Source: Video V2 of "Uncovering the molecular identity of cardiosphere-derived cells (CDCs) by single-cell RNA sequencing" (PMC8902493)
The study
The authors profile CDCs, cells grown from human heart biopsies through 3D spheres and growth factors, against other cardiac cell types. They also test how extracellular vesicles (EVs) released by CDCs or cardiac fibroblasts (CFs), from infants or adults, act on cultured cells.

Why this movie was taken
Videos V1–6 belong to the scratch (migration) assay with primary human endothelial cells. Proliferation was prevented with mitomycin C, a scratch was made in the cell layer, and the culture was followed for 48 h. Conditions were supplemented growth medium (positive control), serum-free medium (negative control), or serum-free medium with infant or adult CDC- or CF-EVs. Neither caption nor frames say which condition this is; by listing order it may be the negative control, but that is unsure. Single greyscale panel, apparently label-free, with no fluorescent marker. The printed clock runs from day 0, 0:00 to day 2, 0:00; about 49 distinct frames suggests roughly one per hour. A scale bar in µm is printed lower left, but its value is hard to read.

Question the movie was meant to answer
How do the endothelial cells and the cell-free area behave over two days after the scratch in this condition?

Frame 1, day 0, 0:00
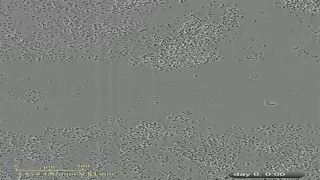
Primary human endothelial cells, the cells that line blood vessels, have just lost their neighbours along a scratch, and the two facing margins have not yet begun to respond. In intact endothelium, VE-cadherin junctions hold the cells in a sheet and contact restrains their movement. In other scratch experiments, cells freed on one side polarise within hours, push out Rac-driven lamellipodia, build new integrin adhesions and crawl into the space, pulling followers along through their junctions. Mitomycin C crosslinks DNA and blocks division here, so any closure should come from migration and spreading, and the remaining cells must cover the space without replacements. The test is how far this medium, with or without EVs, sustains that movement and survival.

At time zero a nearly bare band separates the two cell populations, holding only isolated specks and a few small clusters, probably cells or fragments left by the scratch. The layer is far from uniform: one bank has a dense, coarse-textured patch, perhaps retracted or crowded cells, beside an area almost stripped of cells, while the opposite bank is patchy but more continuous. Closure may therefore be uneven. The contrast is label-free and too coarse to resolve lamellipodia or junctions.

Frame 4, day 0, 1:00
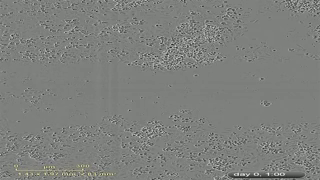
The endothelial cells appear to be settling into a new shape during the first hour rather than migrating: both margins hold essentially the same positions, and the gap is no narrower. Within both banks, the continuous grainy texture gives way to separate clusters with smoother ground between them. Without a label, flattened cells lose contrast, so this probably reflects cells respreading after the scratch and medium change, although retraction or loss of loosely attached cells would also open smooth areas. A focus or image-processing difference in the first frame could add to it.

The dense patch stays at its margin but begins to break into smaller clumps. Beside it, in the area I called almost stripped, a compact group becomes fainter and more dispersed, which fits spreading. A small cluster in the gap instead becomes more compact, so the response is not uniform. A lag before advance is common in scratch assays while cells polarise and build adhesions; this hour alone cannot separate the conditions.

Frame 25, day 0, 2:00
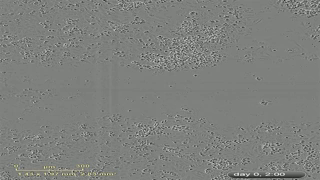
The endothelial cells are still in the lag phase: they are rearranging and perhaps spreading within their banks, but neither margin has clearly advanced. The edge of the dense patch and the opposite bank lie almost where they were an hour ago, so the gap remains essentially as wide.

The dense patch does not continue to fragment, as I suggested earlier. It stays coherent, and its internal spaces partly fill, which suggests that crowded cells are shifting or spreading locally rather than streaming into the wound. On the facing margin, small groups loosen into short strings. In the gap, the cluster that had compacted now flattens into a more elongated form, and a neighbouring cell lengthens and shifts slightly, so some isolated cells are attached and remodelling their shape. Other specks in the gap stay fixed, probably inactive cells or fragments.

Actin remodelling and new adhesions probably underlie these shape changes, but this contrast cannot show them. Two hours without clear advance is still too early to indicate poor support from the medium.

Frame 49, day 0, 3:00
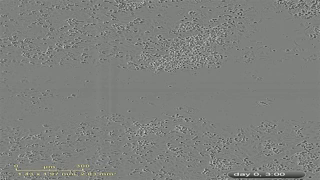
The endothelial cells are still redistributing inside their banks rather than closing the wound; both margins stay within a cell or so of where they were, so the lag now spans three hours. The dense patch loosens along one flank, where a compact lobe breaks into scattered cells, while the split inside it fills in. Its wound-facing edge does not move forward. Crowded cells are probably relaxing into sparser ground beside them, through spreading and local crawling, though weakened cell contacts would look similar.

Isolated cells in the gap behave in opposite ways. A cell just off the dense margin almost loses its contrast, through flattening or detachment, and a small pair farther out also fades. Elsewhere a faint elongated cell becomes compact, suggesting it has rounded up. Several specks have not moved at all, which supports the view that they are inactive cells or debris. Shape change is therefore active and reversible, but it is not yet directed into the wound.

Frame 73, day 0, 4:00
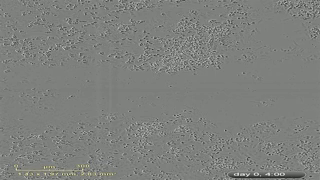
The endothelial cells are still remodelling within their banks, and four hours after the scratch there is no clear closure. The dense patch's edge bulges forward by less than a cell width in one place, and its average front has edged the same way each hour, by about a twentieth of the gap's width in all. The outermost cells opposite hold or slip back slightly.

The patch's loosened flank does not keep dispersing: its scattered cells gather into short, branching strands with clear ground between them. Cells probably re-form contacts and pull on one another as they crawl, although uneven flattening could produce the same pattern. On the facing bank, one cluster near the margin grows denser while another farther along spreads into a fainter arc, so neighbouring groups still behave independently.

In the gap, a small island of cells loses contrast and breaks into fainter pieces, through spreading or loss of attachment. Single specks beyond the dense margin remain fixed and are not acting as pioneer cells.

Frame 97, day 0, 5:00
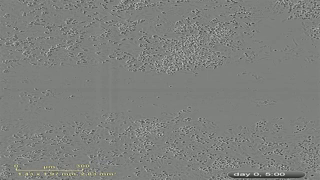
The endothelial cells give the first distinct movement into the wound, though it is local. On the bank facing the dense patch, a short string of cells shifts obliquely, carrying its tip about a cell width farther into the gap, while nearby specks stay fixed. Probably a leading cell is crawling on new adhesions with neighbours attached, but one hour cannot show that this will persist.

The dense patch advances too, but almost imperceptibly: its front now lies about a fifteenth of the gap's width, roughly one cell, beyond its first position, with last hour's small bulge more compact. Behind the edge, a cleft reopens between its main body and the rear lobe, so cells there are still regrouping. In the almost stripped area beside the patch, thin cells now show between the original scattered group. Cells are spreading or crawling onto that bare ground, without crossing the old scratch line.

In the gap, the island that had faded into pieces now has a coherent, elongated outline, favouring spreading over detachment. Another island resolves into distinct clusters, again pointing to shape change by attached cells.

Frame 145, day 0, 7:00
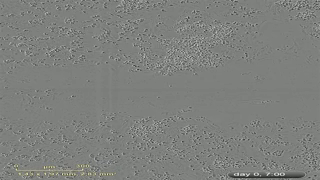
The endothelial cells do not sustain the advance seen at five hours. The leading string's tip stays in place while its cells line up more nearly along the wound, so that move was probably a brief excursion rather than the start of steady closure. Just behind it, margin cells gather from scattered groups into a more continuous arched row. They are probably re-forming contacts that could later support collective movement, though flattening or rounding could also change which cells stand out.

The dense patch's front barely moves in these two hours. A clear space widens between its main body and the strand on its flank, consistent with contact-mediated tension or crawling drawing cells into cords, or with local flattening.

In the gap, the spread island narrows into a longer, thinner form parallel to the wound. Its cells appear attached and perhaps polarised, but the movie's picture is stretched along the wound, which exaggerates length and alignment in that direction. The elongation does not bridge the banks. Seven hours in, cells are remodelling more than they are closing the gap.

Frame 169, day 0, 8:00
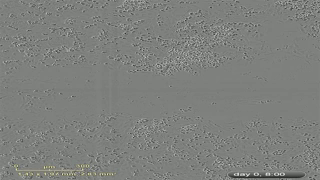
The endothelial cells are still rearranging with little closure: at eight hours the dense patch's front has gained about a tenth of the gap's width since the scratch, too slowly to see from one hour to the next, and the margin opposite is essentially where it was. The arched row that I read as re-forming contacts has loosened into separate groups, so any contacts there were short-lived, or the row reflected passing changes in cell shape. The leading string keeps its tip in place while its rear draws in slightly and stands apart from the bank, consistent with attached cells contracting rather than leading followers forward.

Beside the dense patch, cells in the flank strand bunch together and partly refill the space that had opened, while others line up along the wound edge. A ringed, rounded body appears within the patch margin. It could be a rounding or dying cell, or one floating out of focus; mitosis is unlikely after mitomycin C.

A new pair of compact bodies in the gap has no visible path from either bank, so they may be settled or newly rounded cells rather than migrants.

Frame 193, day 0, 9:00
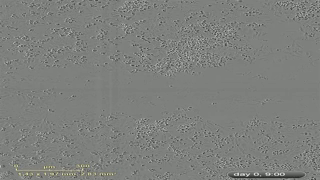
The endothelial cells remain attached and keep reorganising, and at nine hours the layer's advance is real but very slow: the gap in front of the dense patch is about a tenth narrower than at the start, almost all of it from creep of the patch's front. That pace, less than one cell width every few hours, could come from crowded cells spreading outward rather than from directed crawling. On the facing bank, the separated groups join again into a continuous oblique band. This arch has now formed, loosened and re-formed within a few hours, which suggests that neighbours repeatedly make and lose contact, or alternately flatten and thicken. The leading string keeps its tip in place but fades in the middle, perhaps as cells there flatten, and it recruits no clear followers.

Cells that had lined up beside the dense patch lose that row, leaving a short remnant while the patch beside it appears more continuous. Local contraction or crawling could draw them together. The ringed body is gone, favouring a drifting body over a settled cell, though detachment remains possible. In the gap, an elongated island bunches toward its centre, so its stretched shape was reversible and did not lead to bridging.

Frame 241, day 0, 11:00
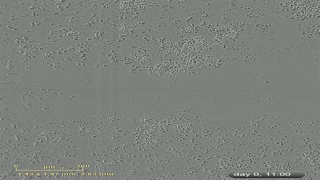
The endothelial cells are colonising bare ground beside the wound far more readily than the wound itself. By eleven hours thin cells cover about nine tenths of the area that was almost stripped, arriving or spreading in from both of its sides, yet they stop along the old scratch line. They can therefore spread and crawl in this medium; scratching can damage the matrix that cells adhere to (PMC12731330), which perhaps makes the scraped track harder to enter.

The dense patch's front keeps creeping and is now about an eighth of the gap's width beyond its first position, while clefts divide its interior into lobes, so the continuity seen at nine hours did not last. On the facing margin the leading string stays separate at ten hours; by eleven, cells fill the space at its rear and it merges with the bank, while its foremost cells fade without moving farther out. Followers may have crawled up to renew contact, or those behind thickened.

In the gap, the island that had bunched up stretches again into a thin line along the wound, evidence that its cells remain attached and active. A compact body appears near a fading pair between ten and eleven hours; it could be one of them rounding up or a drifting cell. Several isolated specks remain fixed.

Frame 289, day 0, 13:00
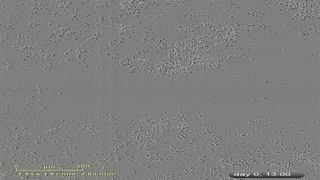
The endothelial cells in the dense patch are knitting back together while its front creeps on, and at thirteen hours the wound before it is at least a seventh narrower than at the start, though still wide open. The clefts that divided the patch begin to fill by twelve hours, and by thirteen the lobes form a nearly continuous mass. On one flank, cells that stood apart now form an oblique strand reaching the patch, probably by crawling into contact with neighbours, though thickening of flattened cells already there could look the same. The front gains less than a cell width in these two hours, in line with its slow creep since the scratch.

At the end of the wound away from the stripped area, where a cluster of cells lay in the gap from the start, thin, streaked cells are spreading into the gap beside both banks. Crawling margin cells and spreading residents could both contribute.

Elsewhere in the gap, the thin island bunches into a compact group again, so its cells keep cycling between stretched and contracted shapes without travelling. Another loose string, farther along, breaks into separate clumps. These look like motile, contractile cells that lack sustained direction; weak growth-factor stimulation could explain it, but the condition is unknown.

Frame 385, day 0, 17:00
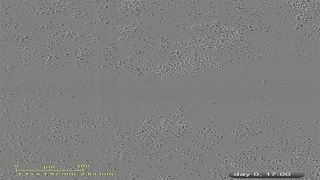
The endothelial cells have almost covered one end of the wound by seventeen hours, while the rest stays open. At the end away from the stripped area, thin, streaked cells now reach nearly from bank to bank, filling the ground around the cluster that lay in the gap from the start. Cells probably crawled in from both banks and the residents spread; together they had little open distance to cover, which may be why only this end fills.

The dense patch's front has crept about a sixth of the gap's width since the scratch. Inside it a cleft reopens from one side, undoing part of the knitting seen at thirteen hours, while cells beside it join into a more continuous row along the wound.

Opposite the patch, a few cells sit about a cell width or two beyond the margin. Nearby, a faint oblique string, visible from about fifteen hours, runs between a gap island and that margin. Migration may be easier for less crowded cells, though spreading by cells already there could look similar.

A speck beyond the patch, which I grouped with inactive material, fades to a faint trace after fifteen hours; it may be a cell spreading late or detaching. The central gap remains open.

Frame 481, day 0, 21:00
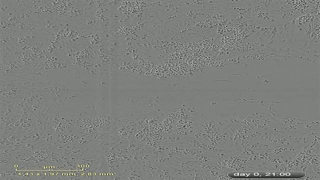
The endothelial cells finish covering the far end of the wound and send individual scouts in elsewhere, while the creep of their main margins reaches its limit. At the end away from the stripped area, thin, streaked cells now fill the gap from bank to bank, a local closure without division. The dense patch's front is farthest out at nineteen hours, nearly a fifth of the gap's width beyond its start, and gains nothing more by twenty-one. The facing margin opposite the stripped area has also come forward, by about a tenth of the gap.

From the patch's flank, a thin process appears by eighteen hours, lengthens into an arc at nineteen and shortens into a branched form at twenty. By twenty-one, a straight, slender profile lies farther out, parallel to the wound and apart from the margin. If this is the same cell, it has probably let go of its neighbours and crawled out, but hourly frames cannot exclude a gap cell changing shape. No followers fill in behind it.

Opposite, the faint oblique string breaks into a small clump, so that inroad did not become a bridge. Farther along, a gap island stretches into a thin line, and a short strand beside it becomes more distinct near the facing margin. Cells can therefore elongate and probably move singly, but weak collective guidance or sparse contacts may keep closure slow.

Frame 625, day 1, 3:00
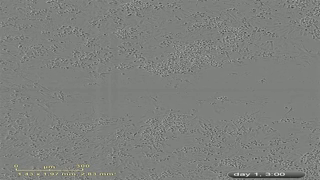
The endothelial cells make and lose their first link onto a margin, and the slow advance of the dense patch turns into a slight retreat; at 27 hours the central wound remains open. The long gap island stretches along the wound toward a strand from the facing margin, and by 25 hours the two form one nearly continuous line. By 26 the joining piece is gone, and by 27 the island has bunched into a clump. Tension along thin cells probably broke the contact, though thinning below visibility could look the same.

Scouts now also leave the dense patch's front. Slender oblique profiles appear just beyond that edge at 22 hours, shorten and fade over the next two, and give way to compact bodies slightly farther out at 25. By 27, only faint, short forms remain. Cells probably extend, contract and move briefly without holding polarity, though hourly frames cannot confirm that these are the same cells. The slender scout seen at 21 hours is no longer distinct, so it did not start a lasting advance.

On the facing margin, the foremost cells of the central cluster draw back or flatten as it becomes more rounded, perhaps because cohesion outweighs outward crawling. At the far end, elongated cells still span most of the gap, but small clear patches begin to open beside the margins.

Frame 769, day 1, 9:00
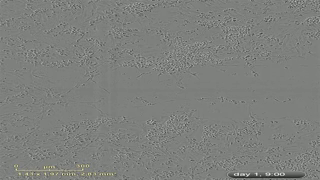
The endothelial cells form another link across part of the wound, this time from the dense patch's bank and again by thin strands rather than an advancing sheet. Just inside the covered far end, a strand extends from that bank from about 29 hours and angles toward a gap island by 32. The island sends a process toward it at 31 to 32 hours, and by 33 a fine line joins them. Both sides probably contribute, through crawling and protrusion that stabilise on contact, although thin cells already there could have gained contrast. Fine oblique lines also appear between the island's neighbourhood and the facing bank, but a continuous crossing is not certain.

Short spurs and a branched strand now leave the dense patch's side, and a spike rises from the facing margin, while the patch's front lies a little behind its farthest position at nineteen hours. The contracted gap island restretches into a beaded chain along the wound. Endothelial cells elsewhere extend and migrate toward each other and join into networks when their pulling deforms a soft fibrous matrix (PMC10797481); whether that applies on this substrate is unknown. Here, cell-cell traction may be favouring links over coverage, leaving the central gap open.

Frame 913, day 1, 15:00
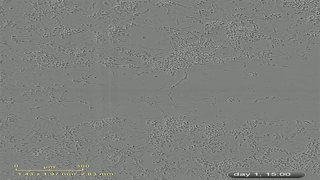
The endothelial cells lose one link across the wound and begin building a possible second one, still as cords rather than a sheet. Toward the far end, the fine line to the gap island holds at 34 hours, when a strand also rises from the facing bank nearby, but the line is gone by 35, when its cells bunch at the end of a shortened strand. They stretch toward the island again at 38, then lie as a small branched group apart from the bank at 39. Traction probably outpulled a weak contact, leaving the cells stranded in the gap, though thinning below visibility could mimic a break.

From the dense patch's front, a short spur at 36 hours lengthens into a branched strand reaching past mid-gap by 39. Opposite, a thin line now joins the central cluster to a small gap island near the strand's tip, but no crossing is visible.

The beaded chain breaks into clumps, and the facing margin's spike disappears. Behind the patch, a clear space framed by cords supports the idea of cells pulling into a network. The main margins do not advance, and apart from its strand the patch's front seems to have given back about half of its early gain, as if the layer were drawing its cells inward.

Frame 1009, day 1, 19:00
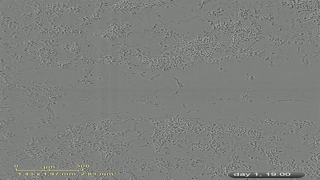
The endothelial cells lose the second possible bridge but build a thicker cord toward the far end, where the wound is now partly spanned. The dense patch's branched strand has lost its base by 40 hours, leaving a short piece in mid-gap. That piece bends at 41, straightens at 42 and lies as an isolated Y at 43, still changing shape, so the cells probably broke contact rather than died. The thin line opposite also fades, leaving a small branched form near that margin.

Toward the far end, the branched group I called stranded stretches into a line reaching its bank at 42, then bunches up and separates by 43: contact was regained and lost again. The nearby gap island instead gathers more cells and sends a process toward the facing bank at 42, which thickens into a cord by 43 and almost reaches it. Traction on sparse contacts probably makes and breaks these links.

Clear spaces ringed by cords enlarge in both banks, and the dense patch's front is back close to its starting line. Cells drawn together into cords would both open those spaces and withdraw the front, although flattening could hide some of them.

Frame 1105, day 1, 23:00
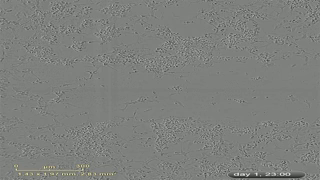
The endothelial cells have not turned the thick cord toward the far end into a lasting bridge. Its island rounds up by 45 to 46 hours, leaving cells below it in separate strands, then rebranches by 47. Cells nearer the dense patch's bank reach back to it with thin processes at 46 and remain close to it at 47, so links there are exchanged rather than accumulated.

In mid-gap, the isolated Y pulls into a clump by 44, stretches along the wound by 46 and bunches again, supporting live, contractile cells. A small group under the dense patch contracts, then meets its edge at 46, probably by crawling back to its neighbours. Another gap island gathers cells and sends processes toward the facing margin at 46, while a strand there extends outward; by 47 neither makes a clear crossing.

Both main margins lie near their starting lines, and the central wound stays open. Near two days, motility persists, so immobility does not explain poor closure; weak persistence or collective coordination probably does.

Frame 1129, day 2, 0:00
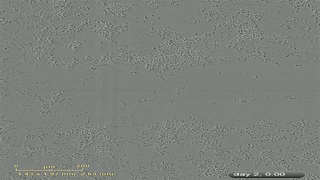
The endothelial cells end the two days still motile, but the wound is not closed: both main margins lie near their starting positions, having lost most of the ground gained in the first twenty hours. Toward the far end, the branched cells that had reached back toward the dense patch's bank now lie against it as a slender process along the margin, with a few small cells left behind in the gap. They were probably reeled in by contraction and adhesion to neighbours, so contact drew cells back rather than pulling the bank forward. The nearby gap island gathers into a denser cluster, joins the cells below it and extends a process along the wound, yet makes no clear crossing. Around it, ground that thin cells covered completely at 21 hours is partly clear again, so even the local closure there was not stable.

Elsewhere, a small gap group stretches into a thin line, and cords around clear spaces in the dense patch's bank become more continuous. With division blocked, traction and cohesion apparently favour networks over coverage. Poor closure fits weak migratory stimulation, as in serum-free medium, but does not by itself identify the condition.

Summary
Endothelial cells close a scratch when freed edge cells polarise, crawl and pull followers through their junctions; with mitomycin C blocking division, migration and spreading must do the work. Here the cells stayed motile but covered only part of the wound, and only for a time. For about 20 hours the layer crept forward: the dense patch's front gained nearly a fifth of the gap's width by 19 hours, and the facing margin opposite the stripped area about a tenth by 21. Meanwhile cells filled the stripped area beside the wound by about 13 hours, stopping at the scratch line. At the opposite end, where a cluster lay in the gap from the start, thin cells covered the gap from bank to bank by 21 hours. From then on, scouts and thin strands made brief links (25, 33 to 34 and 42 hours) that broke, and the patch's front drew back. By 48 hours the banks had become cords and clusters around clear spaces, the main margins lay near their starting lines, and the covered end had partly reopened. Traction and cohesion probably outweighed persistent outward crawling, but neither was measured.

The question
The movie answers the question largely. The cells were active for two days but did not close the scratch: a slow advance until about 20 hours was mostly lost, and the central gap stayed open. Only the end with resident cells was covered. Cell texture occupies about a quarter of the gap at the start, 0.44 of it at 24 hours and 0.48 at 48. In the movie listed first in the series, probably the growth-medium control, the same measure rises from 0.03 to about 0.9 by 24 hours and 0.97 by 48, so this contrast can reveal closure by flat cells. Other movies of the series also stay open, so poor closure fits serum-free medium but does not identify the condition, and no EV effect can be judged.

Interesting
First, the layer reorganises into cords around clear spaces: these occupy about 0.06 of the dense patch's bank at 21 hours, 0.10 at 39 and 0.19 at 48, as the patch's front retreats. Cells may be drawn from a sheet into a network, or some may be lost or flattened. I am confident of the pattern, less of its cause. VE-cadherin and nuclear labelling, with low-dose myosin inhibition, would test it.

Second, cells colonise the stripped area within about 13 hours but stop at the scratch line. Scratching can damage the matrix (PMC12731330), so the scraped track may be less adhesive, although cells in the first movie cross theirs. The boundary is clear, the cause a guess; flat cells already in the stripped area could account for part of the early filling. Recoating the wound with fibronectin, or using a removable barrier, would test it.

Third, links into the gap form and break, and gap islands repeatedly stretch and bunch with little net travel. Contraction may pull scouts back while lasting polarity fails. Confidence is moderate, because hourly frames cannot guarantee cell identity and the picture is stretched along the wound, which exaggerates elongation that way. Minute-scale tracking of sparsely labelled cells with Rac and RhoA biosensors, before and after a VEGF gradient, would help.

